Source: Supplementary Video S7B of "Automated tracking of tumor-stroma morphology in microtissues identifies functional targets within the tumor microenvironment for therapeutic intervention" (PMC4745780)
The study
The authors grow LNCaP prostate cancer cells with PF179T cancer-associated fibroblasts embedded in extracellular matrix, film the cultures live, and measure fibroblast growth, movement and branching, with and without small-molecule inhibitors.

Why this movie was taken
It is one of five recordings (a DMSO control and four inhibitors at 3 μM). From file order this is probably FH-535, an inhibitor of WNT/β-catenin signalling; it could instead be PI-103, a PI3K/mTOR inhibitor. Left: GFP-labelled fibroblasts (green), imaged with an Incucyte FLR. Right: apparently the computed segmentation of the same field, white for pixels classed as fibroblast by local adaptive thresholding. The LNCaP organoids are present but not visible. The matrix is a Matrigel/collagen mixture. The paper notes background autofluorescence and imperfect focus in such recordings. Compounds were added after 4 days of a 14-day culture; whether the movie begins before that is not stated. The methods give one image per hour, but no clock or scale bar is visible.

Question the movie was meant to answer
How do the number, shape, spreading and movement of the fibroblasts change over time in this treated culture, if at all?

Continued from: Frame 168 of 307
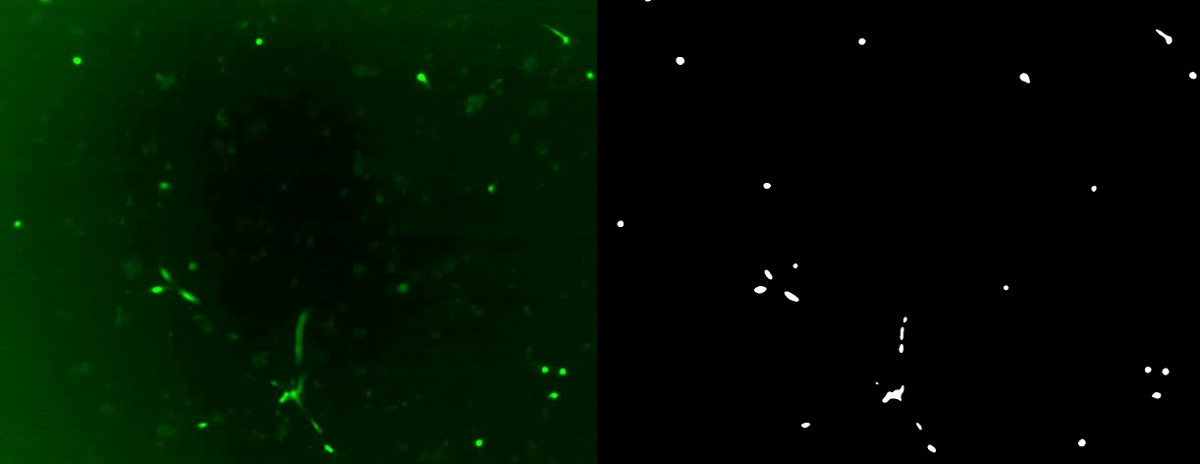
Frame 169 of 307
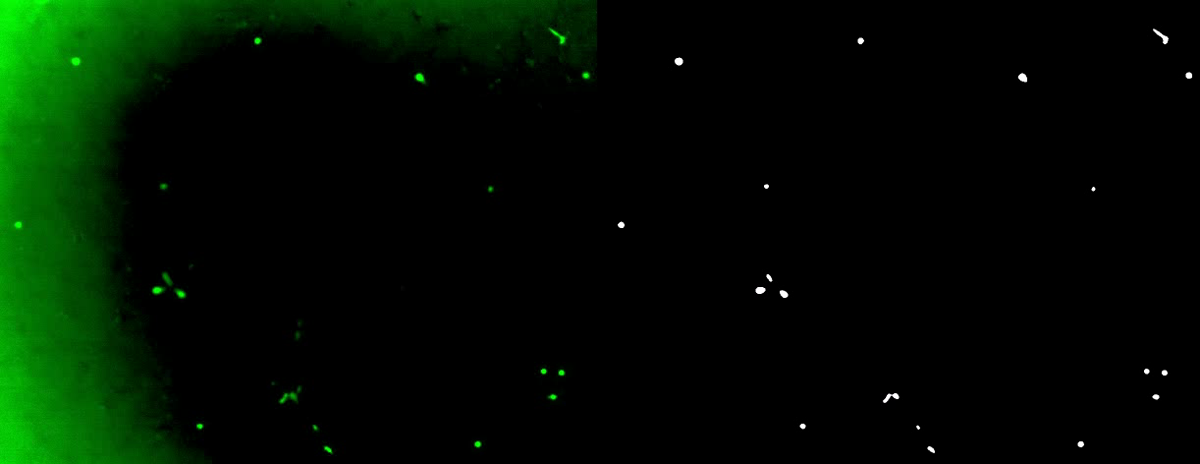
The culture has probably been handled again, and two fibroblasts seem to have contracted in the process. The haze rises steeply along the left and upper sides, and many cells shift together very slightly. This is 72 images after the similar jump at frame 97, or about day 7 if imaging was hourly from embedding. All the companion cultures, including the probable DMSO control, brighten at the same image, which points to a scheduled medium or compound renewal across the experiment.

In the left trio, the lower-right spindle draws in its outer end and becomes a teardrop, while the small spindle at the lower left rounds up. Detachment of weak adhesions, or Rho-driven actomyosin contraction triggered by fresh serum or temperature change, could do this within an hour. Lost contrast may exaggerate it.

The upper-right cell stays extended, so the response is not general. The central spindle, star and right-central cell fade together as the centre darkens, so I count no deaths or broken arms yet.

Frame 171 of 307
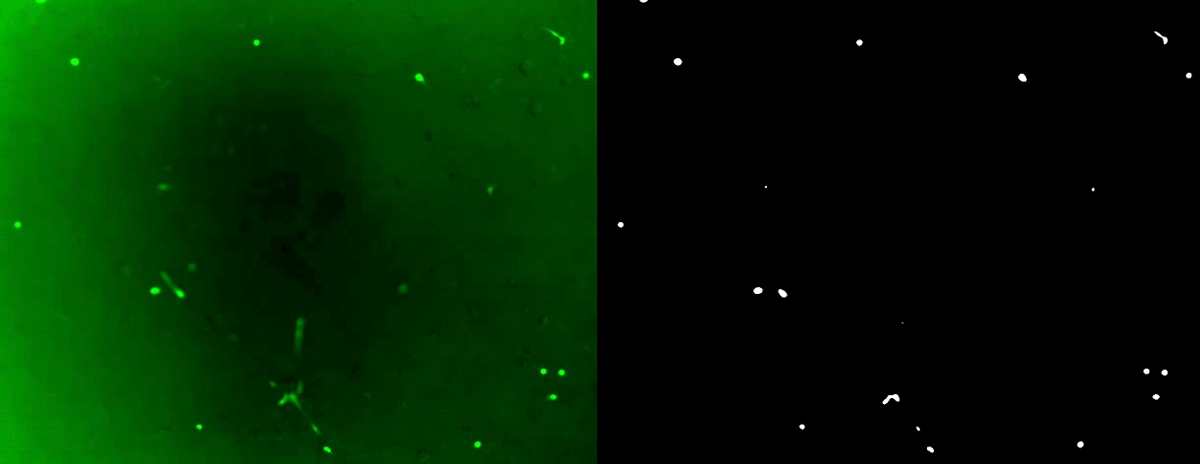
The central fibroblasts have survived the probable handling with their processes intact, supporting my decision to count no deaths or broken arms. The right-central cell, spindle and star all reappear by frame 170 and keep their shapes at 171. The star again shows a slender process reaching the cell below it, too quickly for regrowth, so low signal had hidden it.

In the left trio, the upper piece now runs continuously to the lower-right cell, probably as a thin process that was too dim to see. This weakens my earlier claim that it was a separate cell, although overlap remains possible. That cell's outer end and the small lower-left cell stay compact despite better visibility, so their contraction may be real.

Haze spreads across the centre within two images, as after frame 97, which fits another medium or compound renewal. Dark, rounded shapes on the right may be unlabelled LNCaP structures excluding fluorescence, but they cannot be identified. Higher background shrinks the segmented objects, not the fibroblasts.

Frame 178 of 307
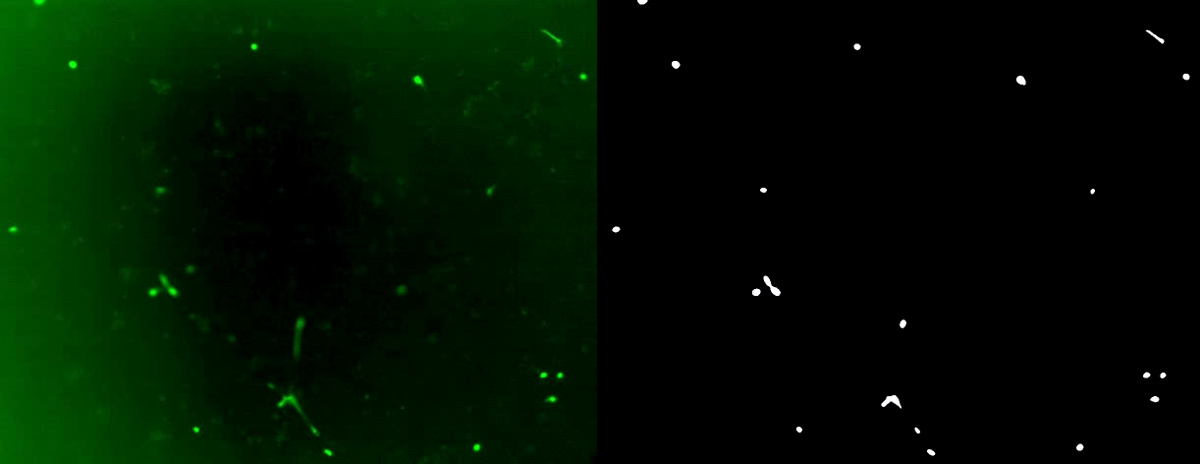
No fibroblast is lost over these seven images, and a few survivors are still actively changing shape. The upper-right cell straightens from a hooked form with a swollen lower end into a slim spindle by frame 175 and stays that way, so it probably still has working adhesions at both ends. The rounded cell at the left edge elongates over frames 177 and 178 and its centre shifts outward by about a third of a cell diameter relative to its neighbours. Two images cannot separate the start of crawling from a protrusion that may be withdrawn; either exceeds the slight shared drift of the gel.

In the left trio, the upper piece and lower-right cell form one continuous rod at frames 175 and 176, then draw together and narrow at the join. Actomyosin contraction of one cell or two abutting cells could do this.

Brief blurring at frame 172, then fading haze, explains the central cells leaving and rejoining the segmentation. Faint irregular specks visible in the centre could be cell remnants or autofluorescent LNCaP material. Continued remodelling argues against complete paralysis by an inhibitor.

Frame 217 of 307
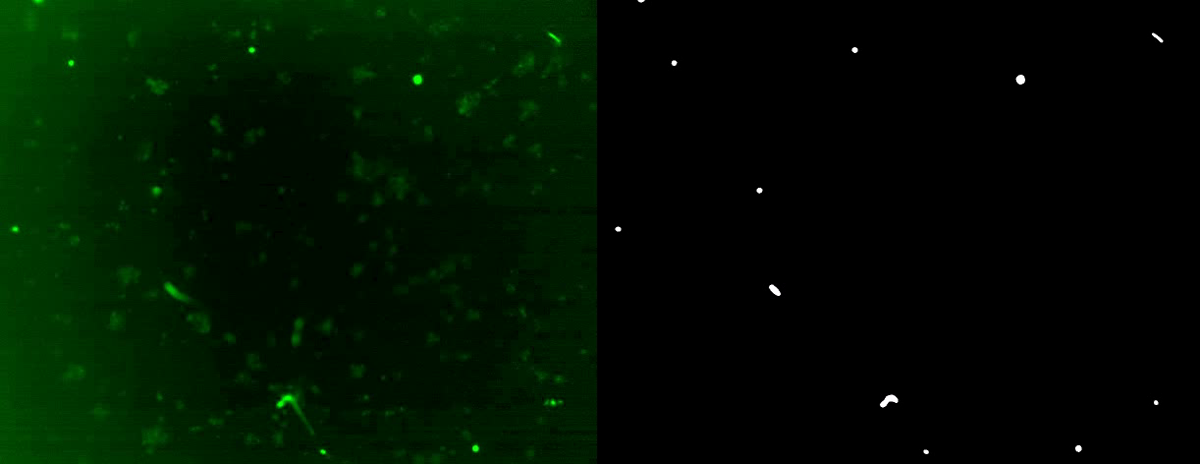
The fibroblast population is still dwindling, while one survivor on the left re-extends. Segmented objects fall from about 20 to 12. Rounded cells vanish at different times: one near the bottom left by frame 193, the upper right-edge cell by 199, and the left trio's small partner by 212. The lower-right trio goes one by one, leaving a small, broken-looking body. Staggered loss favours death with GFP leakage over a focus change. The left-edge cell is back in its old place by about frame 182, so its outward shift was a passing shape change, not migration.

The left trio's two abutting pieces merge into one rod by frame 191, which then lengthens into a spindle with a tapering tail. This favours one cell rather than two and shows that it can still adhere and polarise. By contrast, the upper-right spindle shortens, the central spindle dims and breaks into lumps, and the bright upper cell rounds up, but the star keeps its core and one arm.

The lobed clusters, faintly present before this interval, become plain across the field. Similar bodies in the companion cultures make LNCaP organoids likelier than fibroblast remnants, though display scaling may add to the brightening. In the probable DMSO control, meanwhile, branched fibroblasts keep expanding, so failing treatment-exposed cells are a better explanation than poor culture survival alone.

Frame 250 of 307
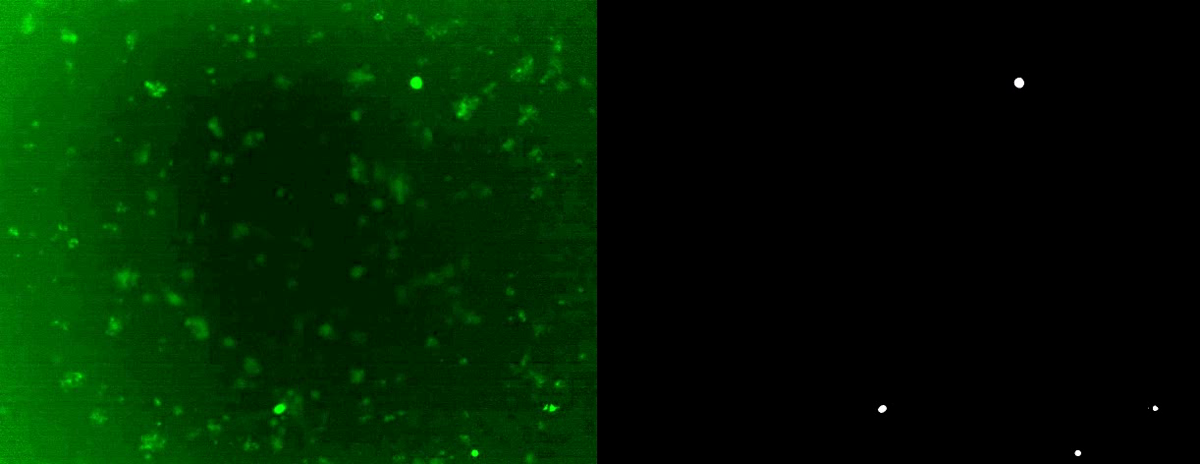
The fibroblast population is collapsing: the last spread cells lose their shape and nearly all survivors disappear. Segmented objects fall from 12 to 4, and the cells themselves vanish one at a time, so rising haze is not the main cause. Rounded cells go first, including the one below the star, then the star's long arm is lost by frame 228, and the upper-right spindle by 233. The star's core shrinks to a small oval by 239, which fits adhesion failure and rounding up. The re-extended left spindle persists until 240, pulls apart from its tail at 241, becomes a stub by 243, and leaves only a faint patch by 250; its recovery was temporary. Death with GFP leakage remains the likeliest explanation.

Haze fluctuates from image to image, but no companion culture jumps near frame 241, so no renewal is evident here. The lobed clusters, probably LNCaP, persist and brighten, but the median width does not increase. In the probable DMSO control, bodies of this kind are rounder and the larger ones markedly wider, so tumour-cell growth may be impaired here too and the effect need not be fibroblast-selective. The control's fibroblasts still form a spreading network at this stage, which makes treatment a likely contributor to the collapse.

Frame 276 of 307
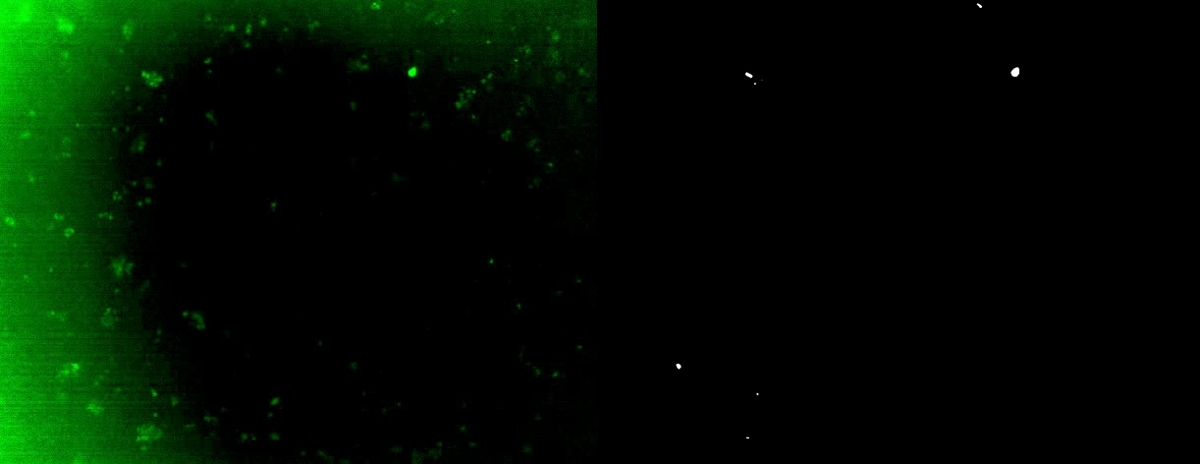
The GFP-labelled fibroblast population is now almost gone, with one clear survivor near the top. The bottom-edge cell vanishes by frame 254, well before the haze rises. The right-edge cell is bright at 264 but gone at 266, when the haze is still low and nearby clusters show clearly, so its loss is real and coincides with a disturbance of the plate. The lower oval cell stays bright through frame 275 but is only a faint speck at 276, while the survivor remains bright, which fits death with GFP leakage. The survivor, round until 266, looks smaller from 267, but the clusters dim even more at that image, so lost contrast explains much of this and true shrinkage is unproven.

The segmented count rises to about six, but several new objects lie on lobed clusters, so this is not fibroblast recovery. Left-side clusters, probably LNCaP, keep their shapes; those in the centre fade together as the background darkens, so their loss cannot be inferred.

The plate was probably handled at frames 265 to 267: the image is completely defocused at 265, everything then sits higher by about a cell diameter, and the haze surges, as it does around frame 267 in the companion cultures. That is about day 11 if imaging was hourly, so another renewal is plausible despite the longer gap.

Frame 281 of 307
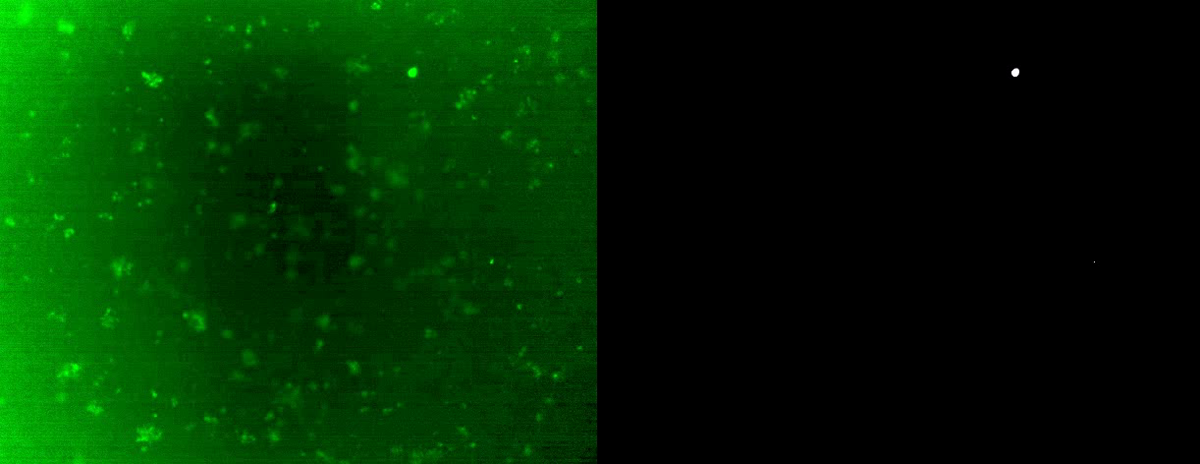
The fibroblast population does not change visibly over these five images: the single clear survivor near the top keeps its place, stays bright and compact, and puts out no processes. Its segmented outline becomes slightly smaller and rounder as background rises, so this is not firm evidence of shrinkage. It still retains GFP, which argues for an intact membrane, but it shows no sign of adhesion or crawling.

The lobed clusters in the centre reappear together at frame 278, at unchanged positions, as haze returns. Signal level or display scaling had hidden them, and as probable LNCaP organoids they have outlasted nearly all the fibroblasts. They look blurrier than the peripheral ones, probably because they lie at another depth.

The lower oval cell does not return even though clusters beside it do, so that fibroblast has really been lost. No cell-sized bright body returns at the right edge either. The segmentation drops its cluster-based objects, confirming that the earlier rise was not fibroblast recovery.

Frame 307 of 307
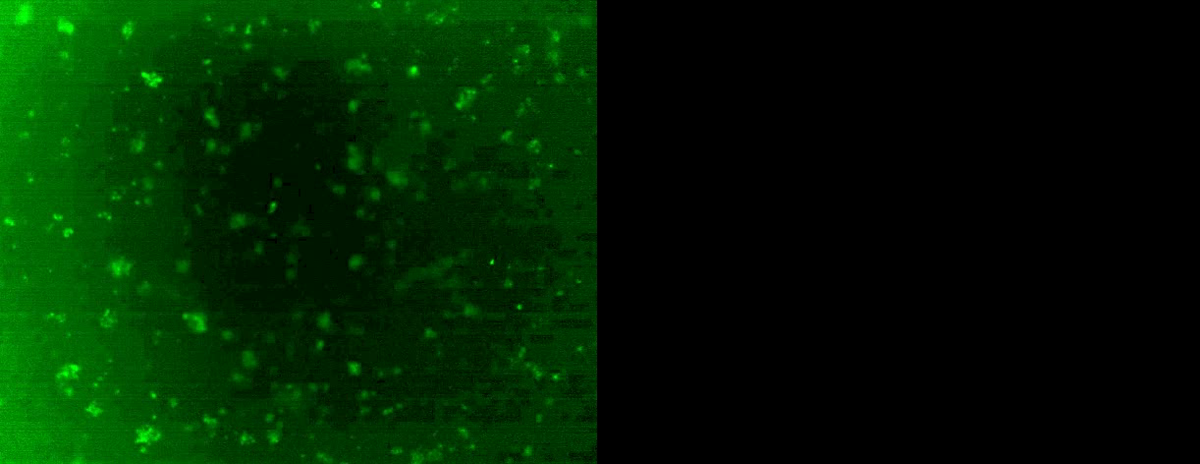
The last clear fibroblast suddenly shrinks and loses part of its GFP, and may be dying. The survivor near the top stays bright and full-sized through frame 296; at 297 its bright area falls to well under half and it leaves the segmentation for good, while neighbouring clusters dim only slightly. A small, intensely bright core with a dim halo then persists to the end. That fits condensation of a dying cell with partial GFP loss better than complete leakage, and a small vertical displacement is also possible. The empty segmentation therefore does not mean that all fibroblast signal has gone.

The lobed clusters keep their shapes and positions throughout, with no visible growth. They could be living but slow-growing LNCaP organoids, or inert autofluorescent material, so my saying they had "outlasted" the fibroblasts does not establish that they are alive. The wider, rounder bodies in the probable DMSO control suggest that LNCaP growth was limited here as well.

Overall, about 95 fibroblasts dwindled to one condensed remnant; a minority spread temporarily, few moved appreciably, and no network formed. The control lost many rounded cells before the likely dosing too, but afterwards its segmented fibroblast area grew about sixfold into a branched network. Inhibitor action therefore probably drives the late collapse, though one culture per treatment cannot exclude well-to-well variation.

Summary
Fibroblasts in a 3D matrix normally survive and spread by gripping collagen through integrins and pulling with actomyosin. Here, about 95 GFP-labelled PF179T cells or tight pairs begin single and rounded. A minority extend processes by frame 56 (about 55 h, if imaging was hourly). By frame 95 they form spindles and a multi-armed star, probably held by stable adhesions, while segmented objects fall to about 40.

Rounded cells vanish one by one throughout, often beside neighbours that stay bright, so death with GFP leakage is the likeliest cause. Background jumps near frames 4, 97, 169 and 267 are shared with all four companion recordings, including the probable DMSO control, so they mark handling of the whole experiment; frame 97 fits day-4 dosing if recording began at embedding. From about frame 104 to 168 several spread cells shorten. Some re-extend, including the left spindle between frames 191 and 217, but the last extended cells collapse between frames 217 and 250, leaving four segmented objects. The last clear fibroblast shrinks abruptly between frames 296 and 297 to a small bright core, and none is segmented at 307.

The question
Largely answered for this culture. Segmented fibroblasts fall progressively from about 95 to none (frames 1, 56, 95, 178, 250, 307). Shape changes from round to spindle or branched in a minority (frames 56–95), then back toward compact or lost (104–250). Spreading is temporary, with no network. Movement is slight: most displacement is shared gel or plate drift, and the one apparent crawling step, at frames 177–178, is reversed within a few images. Focus, haze and display scaling distort some counts and outlines, as at frames 4, 96, 97 and 276.

Comparison with the probable DMSO control separates two phases. Before frame 97 every companion culture also loses cells (control 67 to 39 objects, here 97 to 39), so that loss needs no inhibitor. Afterwards the control's segmented fibroblast area grows about sixfold into a branched network, while here it falls to zero, so treatment probably suppressed spreading and survival. Which recording is which is inferred from file order, one field represents each treatment, and the compound, probably FH-535, also inhibits PPARs (PMC13079168), so the effect cannot be assigned to WNT/β-catenin alone.

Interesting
1. Spread fibroblasts seemed to outlast rounded neighbours: of 35 cells followed by eye from frames 95–96, the 16 spread ones were last visible at a median of about frame 218 and the 19 rounded ones at about 155. Adhesion might protect against anoikis. Confidence is low to moderate, because automatic tracking, which loses cells that break into pieces, found no difference, and healthier cells may simply spread better. Track each cell's shape and fate with a caspase reporter, and vary integrin-ligand density.

2. The spread cells at frame 95 lay more often in the lower half of the field, but they were not clustered more tightly than chance, and some lay near the top. Local collagen, depth or cell density could favour spreading, and focus hid some processes. Confidence in a regional bias is low. Combine collagen second-harmonic imaging with nuclear labels in several fields.

3. Lobed clusters, faint from about frame 114 and plain by 217, are probably LNCaP organoids. They stay small here and in the companion that is probably PI-103, whereas those in the probable DMSO control and the other two cultures are wider and rounder. The treatment may therefore limit tumour-cell growth too, directly or through loss of fibroblast support. Confidence is moderate for the size difference, if magnification is equal, and low for its cause; display scaling also affects their visibility. Use an LNCaP nuclear marker, viability dye and single-cell-type cultures.

